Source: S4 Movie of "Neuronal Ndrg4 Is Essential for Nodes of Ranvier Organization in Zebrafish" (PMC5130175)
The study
The authors use zebrafish embryos with ndrg4 mutated (CRISPR) or knocked down (morpholino) to test what this gene does in the myelinated axons of the posterior lateral line nerve (PLLn), a peripheral nerve. As part of this they film organelles in the living nerve.

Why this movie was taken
It is the control recording, to be compared with a matching movie of an ndrg4 morphant. mito::GFP mRNA was injected at the one-cell stage, so green marks mitochondria. The embryo is live, anaesthetised with tricaine and embedded in agarose, 48 hours post fertilization, at 28°C. In this paper "control" can mean wild type, non-mutant or mismatch-morpholino-injected; which one is not stated here. Single panel, confocal, lateral view of the PLLn, anterior left, dorsal up. One frame every 4 s for about 6 min; no printed clock or scale bar, and scale is not given.

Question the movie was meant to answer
Do mitochondria move along the axons of the control nerve, and if so how, in which directions and how fast?

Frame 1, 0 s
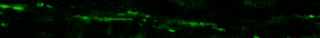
The posterior lateral line nerve is a bundle of sensory axons whose cell bodies sit in a ganglion behind the ear. The axons run tailward to the neuromasts, the sense organs that detect water movement. Schwann cells accompany the axons, but this nerve begins to myelinate only at around 3 days (PMC11921805), so at 48 hpf the axons are probably still being sorted and largely unmyelinated. Because the axons are so long, mitochondria must be delivered far from the cell body to supply ATP and buffer calcium. In neurons generally, kinesin-1 carries them outward along microtubules and dynein brings them back (PMC7896009), while others stay docked. Here, outward (anterograde) travel would be toward the tail and retrograde travel toward the head. This control recording asks how much of that traffic a nerve with working ndrg4 carries.

At the start, the mitochondria form a sparse, uneven population, with elongated profiles and short rods lying mostly along the nerve axis, as expected of organelles confined in thin axons. The longest streaks may be several mitochondria end to end or in neighbouring axons. In the bright anterior profile, two segments are separated by a dim gap, so they could be separate organelles or one partly out of the focal plane. Since the mRNA was injected at the one-cell stage, some signal may belong to Schwann or other nearby cells. One frame cannot tell docked mitochondria from moving ones.

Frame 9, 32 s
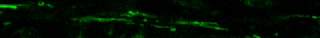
Mitochondria in this control nerve are already being carried along the axons, in both directions, while many others stay docked. At the anterior end, the bright mitochondrion draws its tailward tip headward, slowly at first and then faster after 20 s. More posteriorly, a small mitochondrion near the ventral edge barely moves for about 20 s, then also runs headward. The ring-shaped mitochondrion and several puncta keep their places, so this is transport and not drift of the embryo.

Tailward traffic is visible too. A thin mitochondrion emerges from the tailward end of the lower central streak at 16 s and reaches the docked punctum beyond it by 20 s. It stands clear of the streak at 24 s and overlaps the posterior group at 28 s. Its tip advances by about 3% of the imaged stretch in each 4 s step from 16 to 24 s, as expected of one anterograde mitochondrion passing its docked neighbours, although it cannot be followed inside the posterior group.

The pause-then-run behaviour fits motors engaging intermittently, dynein probably driving the headward runs and kinesin the tailward ones. The anterior gap closes and reopens, so whether it separates two organelles remains unresolved.

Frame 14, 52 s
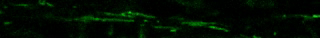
The bright anterior mitochondrion completes its headward run and leaves the field. Its tailward end retreats in every frame, fastest between 36 and 40 s, and is gone by 52 s. Such sustained retrograde travel, with varying speed but no reversal, fits a large organelle pulled by dynein. As it withdraws, it uncovers a dim mitochondrion already visible behind it at 32 s, which stays put through 52 s. It was therefore probably docked and partly hidden by the brighter one, and nothing shows it being shed by fission.

The small ventral mitochondrion, probably the earlier runner, now barely creeps headward, so its run has lapsed into a near-pause. From 44 to 52 s, the dorsal central cluster extends headward, suggesting a dimmer mitochondrion setting off from stationary ones.

At 36 s a thin profile reaches far tailward from the posterior group, then only a shorter tip remains. This is a fast passage, but its direction is unresolved at 4 s sampling. The ring and most neighbouring mitochondria remain docked.

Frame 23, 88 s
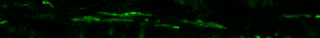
A thin mitochondrion probably travels headward through the posterior group, adding to the retrograde traffic. At 56 s its profile reaches far tailward, toward the ventral edge, along much the same path as the 36 s passage. By 64 s its tail end is fading and drawn back, and by 72 s it is gone. The group then extends headward at 76 s, and a dim segment lies ahead of it at 80 s. This order fits a dynein-driven run past docked neighbours, though overlap prevents following one organelle throughout.

The small bright mitochondrion between the central and posterior groups instead creeps tailward until about 72 s, then stalls. That is slow net anterograde movement, perhaps from weak or opposed motor pulling.

From 64 s, a gap resolves the lower central streak into two profiles; departure of an overlapping mitochondrion or fission could explain it. The ring becomes a bent rod by 80 s without leaving its place, so a docked mitochondrion can still reshape or tilt.

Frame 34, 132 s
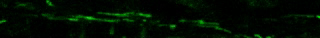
A longer tailward run strengthens the case for anterograde transport in this nerve. A thin mitochondrion appears near the dorsal anterior edge by 112 s. At 116 s its tailward end is just ahead of the docked mitochondria, by 124 s a bright rod lies past them, and by 132 s a similar profile overlaps the central group. These successive positions fit one fast organelle, probably driven by kinesin, though others could be mixed in. A faint profile behind it may be a second tailward traveller.

Over the same stretch, a thin profile extends slowly headward from the central group from 104 s, then stops by about 116 s, consistent with a short retrograde move. From 116 s, a dim profile reaches tailward from the posterior group, but its direction is uncertain.

The small bright mitochondrion remains stalled, with at most a slight headward shift. The dorsal central streak shows a gap from 96 s that has nearly closed again by 132 s, so it may separate mobile mitochondria lying end to end.

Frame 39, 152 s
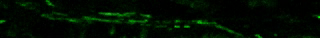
Anterograde traffic now becomes prominent, and a previously stalled mitochondrion joins it. A dim profile beneath the docked punctum at 140 s is probably the short rod just ahead of the small bright mitochondrion at 144 s. The two merge into one longer profile at 148 s, then appear as two short segments at 152 s, both tailward of the old stall site. The best fit is a kinesin-driven runner overtaking or joining the stalled organelle as its own movement resumes; brief fusion and fission are possible but not shown. In the lower central group, the bright segment that arrived from the anterior nerve keeps advancing tailward through 140 s, then is lost among its neighbours.

The profile reaching tailward from the posterior group advances, mainly between 136 and 140 s, and a gap opens behind it at 148 s, so its movement is probably anterograde. Near the tailward end of the field, a faint mitochondrion shifts tailward until 140 s, and the longer one beside it probably exits that way.

The gap in the dorsal central streak is closed from 136 s and reopens by 152 s, as mobile, overlapping mitochondria would make it do.

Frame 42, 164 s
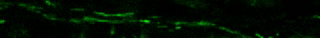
Mitochondria now run in opposite directions at once, with neighbours starting and stopping independently, as expected if each organelle's own motors set its behaviour. Anteriorly, a thin mitochondrion slips headward in every frame and merges with the dorsal anterior group by 164 s. Another thin profile appears ahead of the dorsal central streak at 156 s, lies farther headward at 160 s, then halts. Both fit dynein-driven runs, the second lapsing into a pause.

Behind the central streaks, a short dorsal rod travels tailward, fastest from 152 to 156 s and then slowing. Below it, a rod at the end of the lower streak jumps tailward by 156 s and advances a little more. A bright profile lies headward of it at 164 s; this could be that rod reversing or a new arrival as the first runs on.

Of the two ventral segments, the headward one stays while the other is gone by 156 s, when an extra profile overlaps the posterior group. It probably continued tailward, so only one of the pair kept moving.

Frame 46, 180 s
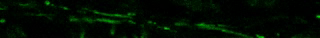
Retrograde transport dominates this stretch, and two bright mitochondria show how differently a headward run can end. The bright one at the tailward end of the lower central streak slides headward at a nearly steady pace from 164 to 172 s, then can no longer be told apart from the mitochondria there. This confirms headward movement, whether it is the earlier tailward rod reversing or a new arrival. The punctum behind it from 168 s stays put; it was probably docked and hidden, though fission is possible.

The small ventral mitochondrion also runs headward until 172 s, then stalls beside the dim segment already there. It may be the earlier tailward traveller returning, so dynein would have taken over from kinesin before the organelle paused again.

Dorsally, the halted thin mitochondrion shifts headward by 168 s, pauses, then probably moves on by 176 s. The anterior profile below it also shifts headward, mainly before 172 s.

In the posterior group, the thin tailward profile shortens by 172 s and extends again by 176 s, which could be a reversal or two organelles crossing.

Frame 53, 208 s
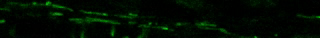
Retrograde runs again dominate, and one mitochondrion goes through a full start, run and stop. A brighter segment slides headward along the lower central streak from about 184 to 192 s, and by 200 s the best match is a bright rod beyond the group. It moved fastest in between, edged forward once more by 204 s, then stalled. Dynein probably took hold gradually, then lost its net pull or the organelle became anchored.

Dorsally, a short rod jumps headward to the docked punctum by 184 s. At 208 s part of the dorsal central streak slides headward, opening a gap. The thin posterior profile separates from its group by 188 s, then its tailward end draws back slowly, also retrograde.

Anterograde traffic persists: a long thin profile lies headward of the punctum at 204 s and a rod beyond it at 208 s, probably one kinesin-driven runner. Near the tailward end, a faint mitochondrion shifts tailward from 192 to 196 s. A brighter profile then lies well headward of it at 200 s and advances tailward in each frame to 208 s. This is best read as two anterograde organelles in succession, since no headward run is resolved between them. The small ventral mitochondrion stays stalled.

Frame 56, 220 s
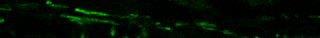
Anterograde transport takes over in the anterior nerve, and a stalled mitochondrion reverses. The rod that had run headward and stopped beyond the lower central group now moves tailward in successive frames, returning to the group's headward end by 216 s and overlapping it further by 220 s. Its earlier stall was therefore a pause and not lasting anchorage. Kinesin probably gained the net pull from dynein, although this movie does not show the motors.

Dorsally, the long mitochondrion just tailward of the punctum creeps forward until 212 s, then runs fast. It bridges the gap to the central streak at 216 s and clears its old site by 220 s, leaving a brighter combined profile. Overlap explains this brightening without requiring fusion. A dimmer profile then lies in its wake, perhaps a second tailward traveller that passed the punctum.

Near the tailward end, another mitochondrion leaves tailward, mainly before 216 s. A brief extension behind the lower central streak at 212 s could be a headward passage. The small ventral mitochondrion and punctum stay put.

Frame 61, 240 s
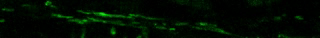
Anterograde transport keeps its hold on the anterior nerve, and the bright dorsal mitochondrion shows a gradual start. It creeps tailward until about 232 s, then moves faster along the central streak, its brightest part still in the streak's headward half at 240 s, probably as kinesin gains the net pull. A thinner mitochondrion precedes it, protruding from the streak's tailward end at 236 s and reaching farther by 240 s. The thin mitochondrion in its wake also leaves the punctum tailward, mainly after 228 s, and seems to stop at the streak's headward end.

Ventrally, the reversed rod probably continues over the lower group, where a brighter segment advances tailward. Another mitochondrion appears behind it at 228 s, approaches the group until 236 s, then slips slightly headward. Overlap makes these identities tentative.

Farther tailward, the small ventral mitochondrion creeps tailward, so its long stall was not permanent anchorage. Just dorsal to it, one short profile resolves into two puncta that gradually separate and then persist. This could be fission, or two overlapping mitochondria parting. At the tailward end of the field, one mitochondrion probably jumps headward by 228 s, so retrograde traffic persists.

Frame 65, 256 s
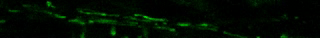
Anterograde transport now strings several mitochondria into a tailward convoy. The bright dorsal mitochondrion, after its gradual start, keeps a nearly even pace in every frame and clears the central streak, as expected once kinesin holds the net pull. The thin mitochondrion ahead of it also runs tailward, dimming by 248 s.

Just ventral to them, a rod lies across the two puncta at 248 s. By 252 s the puncta stand clear again and extra signal overlaps the docked mitochondrion farther tailward. This is probably a runner passing docked neighbours, though it could be confused with the thin one.

Anteriorly, a rod slides tailward over the lower group after 244 s, leaving a short one in its wake from 252 s. The mitochondrion nearest the head creeps tailward, then nearly stalls. The posterior group's thin extension separates by 252 s, probably anterograde, and a small mitochondrion near the tailward end exits after 248 s.

No retrograde run is clear here, while the small ventral mitochondrion and dorsal anterior punctum stay docked.

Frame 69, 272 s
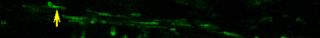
Traffic is now bidirectional again, ending the stretch with no clear retrograde run. A thin mitochondrion leaves the headward end of the dorsal streak by 260 s and reaches the docked anterior punctum by 264 s, where it seems to stop, probably a dynein-driven run lapsing into a pause. In the opposite direction, the mitochondrion nearest the head leaves its place tailward around 264 s. A thin profile lies just headward of the punctum at 268 s, and a brighter one lies on its tailward side at 272 s, where the authors' arrow now points. These positions best fit one anterograde runner passing the punctum, although overlap with the retrograde arrival keeps its identity tentative. Near the tail end, a small mitochondrion enters and runs headward, fastest after 268 s.

The anterograde convoy continues. The bright dorsal mitochondrion reaches the posterior group by 264 s, leaving a docked one behind. A bright segment leaves the lower group, uncovering two stationary puncta, and slows after 268 s. The rod behind it lingers until 264 s, then runs tailward. Docked mitochondria staying put as runners pass suggests that the traffic does not dislodge them.

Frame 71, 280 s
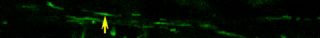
Anterograde transport produces one of the clearest runs of the movie, now tracked by the authors' arrow. A mitochondrion leaves the docked dorsal anterior punctum as a short rod by 276 s and overlaps the dorsal central mitochondrion by 280 s. It covers 7-8% of the imaged stretch in each of the two steps, as expected from sustained kinesin-driven motion without a pause. A shorter profile stays beside the punctum after the runner has left, so the earlier retrograde arrival probably halted there and is a separate organelle.

Ventrally, the lower group's bright segment advances tailward, while a thin rod appears ahead of the group only at 276 s. It could be joining the group or leaving headward. The bright central segment keeps advancing tailward more slowly.

Retrograde movement persists as the bright posterior mitochondrion edges headward. Near the tail end, the headward runner probably contributes to a longer profile by 276 s, which then shifts little. The punctum and small ventral mitochondrion remain docked.

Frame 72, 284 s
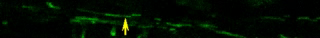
Kinesin-type anterograde transport probably continues without a pause in the tracked mitochondrion, which slides tailward until its front nearly touches the short docked mitochondrion beyond the central streak. It also overlaps the dorsal central mitochondrion, so the longer combined profile need not mean fusion. A dim, thin profile in its wake could be a follower or one uncovered as the runner left.

Ventrally, the thin rod's headward end moves tailward as the lower group brightens, favouring my earlier option that it was joining the group. The bright central segment speeds up after its slow advance: it clears its old site, leaving small puncta exposed, and overlaps the next mitochondrion tailward.

Retrograde traffic also persists near the tail end, where the long profile shifts headward and brighter mitochondria appear behind it, probably entering from farther along the nerve. The anterior punctum and small ventral mitochondrion remain docked as traffic passes in both directions.

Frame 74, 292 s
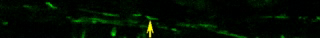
The tracked mitochondrion completes a pass of a docked neighbour, showing that anterograde transport can continue through a crowded stretch. It overlaps the short docked mitochondrion at 288 s, briefly making a longer, brighter profile, and lies beyond it at 292 s, leaving that neighbour in place. It covers about 8% of the imaged stretch in these 8 s, roughly half its earlier pace, so kinesin probably keeps the net pull while load, a brief pause or crowding slows it. A small punctum farther tailward shifts headward by 288 s, so it could form part of the final profile. The dim profile left in the runner's wake barely moves, favouring an uncovered, docked mitochondrion over a follower.

Retrograde traffic strengthens near the tail end, where a bright mitochondrion runs headward, faster after 288 s, and others appear behind it. The long profile ahead shifts headward, then stalls or slightly reverses.

Ventrally, a thin profile reaches headward from the lower group only at 288 s; its direction is unresolved. The bright central segment advances to the next mitochondrion, then becomes hard to distinguish. The anterior punctum and small ventral mitochondrion stay docked.

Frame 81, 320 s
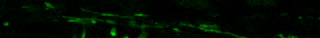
Anterograde transport dominates again. A long, thin mitochondrion ventral to the tracked runner's path slides tailward from 296 s and reaches the posterior group by about 304-312 s. It appears within one step at the tailward end of the lower central group, so it probably emerged from among those overlapping mitochondria. It is unlikely to be the bright central segment, which had already reached the posterior group. The tracked mitochondrion itself is no longer identifiable after 292 s. It may have joined this path, run on or left focus, so the end of its run is unknown.

Near the tail end, the bright mitochondrion that had been running headward now lies farther tailward at 296 s and again at 300 s, then leaves the field. This fits a rapid switch from dynein to kinesin, unless two organelles crossed. A thin one probably follows tailward from 312 s.

Beside the short docked mitochondrion, a small rod edges headward until 300 s, then seems to turn back and rests on its tailward side by 312 s. Retrograde movement is modest: a thin profile extends headward from the lower group until 312 s, then partly withdraws. The anterior punctum and small ventral mitochondrion stay docked.

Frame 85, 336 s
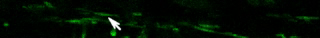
Retrograde transport claims the dorsal central mitochondrion, which stays put until 332 s and then slides headward by 336 s, where the authors' arrow now points. Dynein probably gains the net pull after this pause, although one 4 s step shows only the start of a run. Signal linking it to the short docked mitochondrion lengthens until 332 s, then mostly clears, so a second, thinner organelle may be involved.

Ventrally, a thin mitochondrion probably leaves the lower group headward: it protrudes from 328 s, reaches farther by 332 s and is dimmer farther headward at 336 s. Just tailward of the group, a short rod instead advances tailward while dimming.

Anterograde traffic also persists near the tail end, where a rod seen at 324 s is best matched by a brighter one farther tailward at 328 s, which then advances more slowly. Near the head, signal extends between the anterior mitochondrion and the punctum; its direction is unresolved. The small ventral mitochondrion remains docked.

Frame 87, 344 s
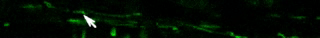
Retrograde transport carries the arrow-marked dorsal mitochondrion onward, so the start seen at 336 s becomes a run. It advances modestly headward by 340 s, then much farther by 344 s, as expected if dynein's net pull strengthens after a pause. A dim profile already ahead of it makes its identity slightly uncertain. A thinner mitochondrion stays behind, extending toward the short docked one by 344 s; it supports my earlier suggestion of a second organelle, but its direction is unresolved.

Near the tail end, the bright rod instead runs tailward and has nearly left by 344 s, while a dimmer one behind it creeps the same way. This adds to the anterograde traffic.

Ventrally, the lower group's bright segment shifts tailward, then back, with little net movement. The thin mitochondrion thought to be leaving headward gets no farther, so it may have stalled, turned back or left focus. The small ventral mitochondrion remains docked.

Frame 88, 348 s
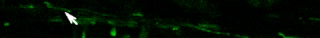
Dynein-type retrograde transport carries the arrow-marked dorsal mitochondrion on without a pause. Its tailward end shifts well headward again, and its profile now reaches the docked anterior punctum as one slanted streak. Overlap explains this without fusion, and one frame cannot show whether it will stop there or pass.

The thinner mitochondrion behind it also appears to run headward: its signal clears away from the short docked mitochondrion and now lies, dimmer, over the site the leader has left. This favours a retrograde follower, settling the direction I left unresolved at 344 s.

Ventrally, the lower group's bright segment probably slips headward too, as a dimmer rod now lies ahead of its old place, though the arrow hides part of the path.

Opposite traffic continues near the tail end, where the rod that had been creeping tailward now runs faster and reaches the field edge, probably driven by kinesin. The small ventral mitochondrion remains docked.

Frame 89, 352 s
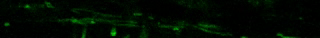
Retrograde transport probably carries the tracked dorsal mitochondrion up to or past the docked anterior punctum. The slanted streak is gone and the punctum stands clear again, so the mitochondrion has left its last position. Its destination is not resolved: dim signal lies just headward of the punctum, but similar signal was already there at 340-344 s, before the mitochondrion arrived. It could still be moving under dynein's net pull, be paused beside the punctum or have left focus.

Its follower does not keep pace. Thin profiles still lie over the leader's old site and now look forked, so it has probably paused among neighbours; one may be a separate mitochondrion.

Ventrally, the lower group's bright segment is in view now that the arrow no longer covers it, and the dimmer rod ahead lies closer to the group. The headward slip I suggested at 348 s is therefore doubtful.

Anterograde traffic continues: the rod at the tailward field edge has left, and a gap opens in the posterior group's tailward profile, perhaps as one mitochondrion moves on. The small ventral mitochondrion remains docked.

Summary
The sensory axons of this nerve supply distant neuromasts, so they need mitochondria far from their cell bodies. The control nerve combines a docked population with mobile mitochondria moving both ways. In other neurons, kinesin drives outward (tailward) runs and dynein headward ones (PMC7896009); the motors are not shown here.

A bright anterior mitochondrion ran headward and left by 52 s, while a thin one ran tailward from the lower central streak into the posterior group at 16-28 s. A longer tailward run came at 112-132 s, and by 152-164 s neighbours moved in opposite directions. Headward runs were most evident at about 164-208 s. One rod stalled around 204 s, then reversed by 216-220 s. Tailward traffic prevailed from about 208 to 300 s, including the dorsal mitochondrion that crept, then ran. An arrow-marked mitochondrion ran tailward from 272 to 292 s, passing a docked neighbour. The dorsal central mitochondrion, still until 332 s, then ran headward, reaching the dorsal anterior punctum at 348 s. That punctum stayed docked throughout, and the small ventral mitochondrion was docked for long periods.

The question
The movie answers partly. Mitochondria clearly move along the control nerve in both directions, in runs broken by pauses and occasional reversals. The clearest anterograde run is at 272-292 s, and the clearest retrograde runs are at 0-52 s and 332-348 s. Speed is only relative: by the authors' arrows, the tailward runner covered about 29% of the imaged stretch in 20 s, some 22% in the first 12 s and then at about half that pace, while others crept or stalled. Without a scale, no velocity can be given. At 4 s sampling with overlapping axons, many identities are tentative, so neither the mobile fraction nor a directional bias is secure. Any effect of losing ndrg4 needs a matched comparison with the morphant movie.

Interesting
1. Runners pass docked mitochondria without dislodging them (288-292 s). Passing organelles may share an axon, with docked ones anchored, or use neighbouring axons. I am confident of the passing, not of the anchoring. Sparse axon labelling could separate these options. In mature zebrafish retinal axons, loss of both syntaphilins leaves fewer mitochondria stationary (PMC6751374), so the same mutants could test anchoring here.

2. Traffic seems to come in directional bouts: net displacement of the changing signal is tailward at 0-28, about 112-148 and about 204-300 s, and more weakly headward at about 32-70 and 164-196 s. This could reflect shared regulation, for example by calcium, or chance, since one bright organelle running for several frames can make a bout by itself. Confidence is low. Longer kymographs compared with randomized run timings, plus calcium imaging, would test it.

3. Along the ventral side of the nerve, three signals elongated across its axis brighten while the overall signal does not. The brightest rises gradually, about fivefold between 0 and 320 s, and the others about two- to threefold; they shift only about 1% of the imaged stretch, in line with slow tissue drift. They may be mitochondria in Schwann or other nearby cells, or in axon branches; focal drift could explain the brightening. I am fairly sure of the signals, unsure of their source. Axon and Schwann-cell membrane markers with z-stacks would identify them.

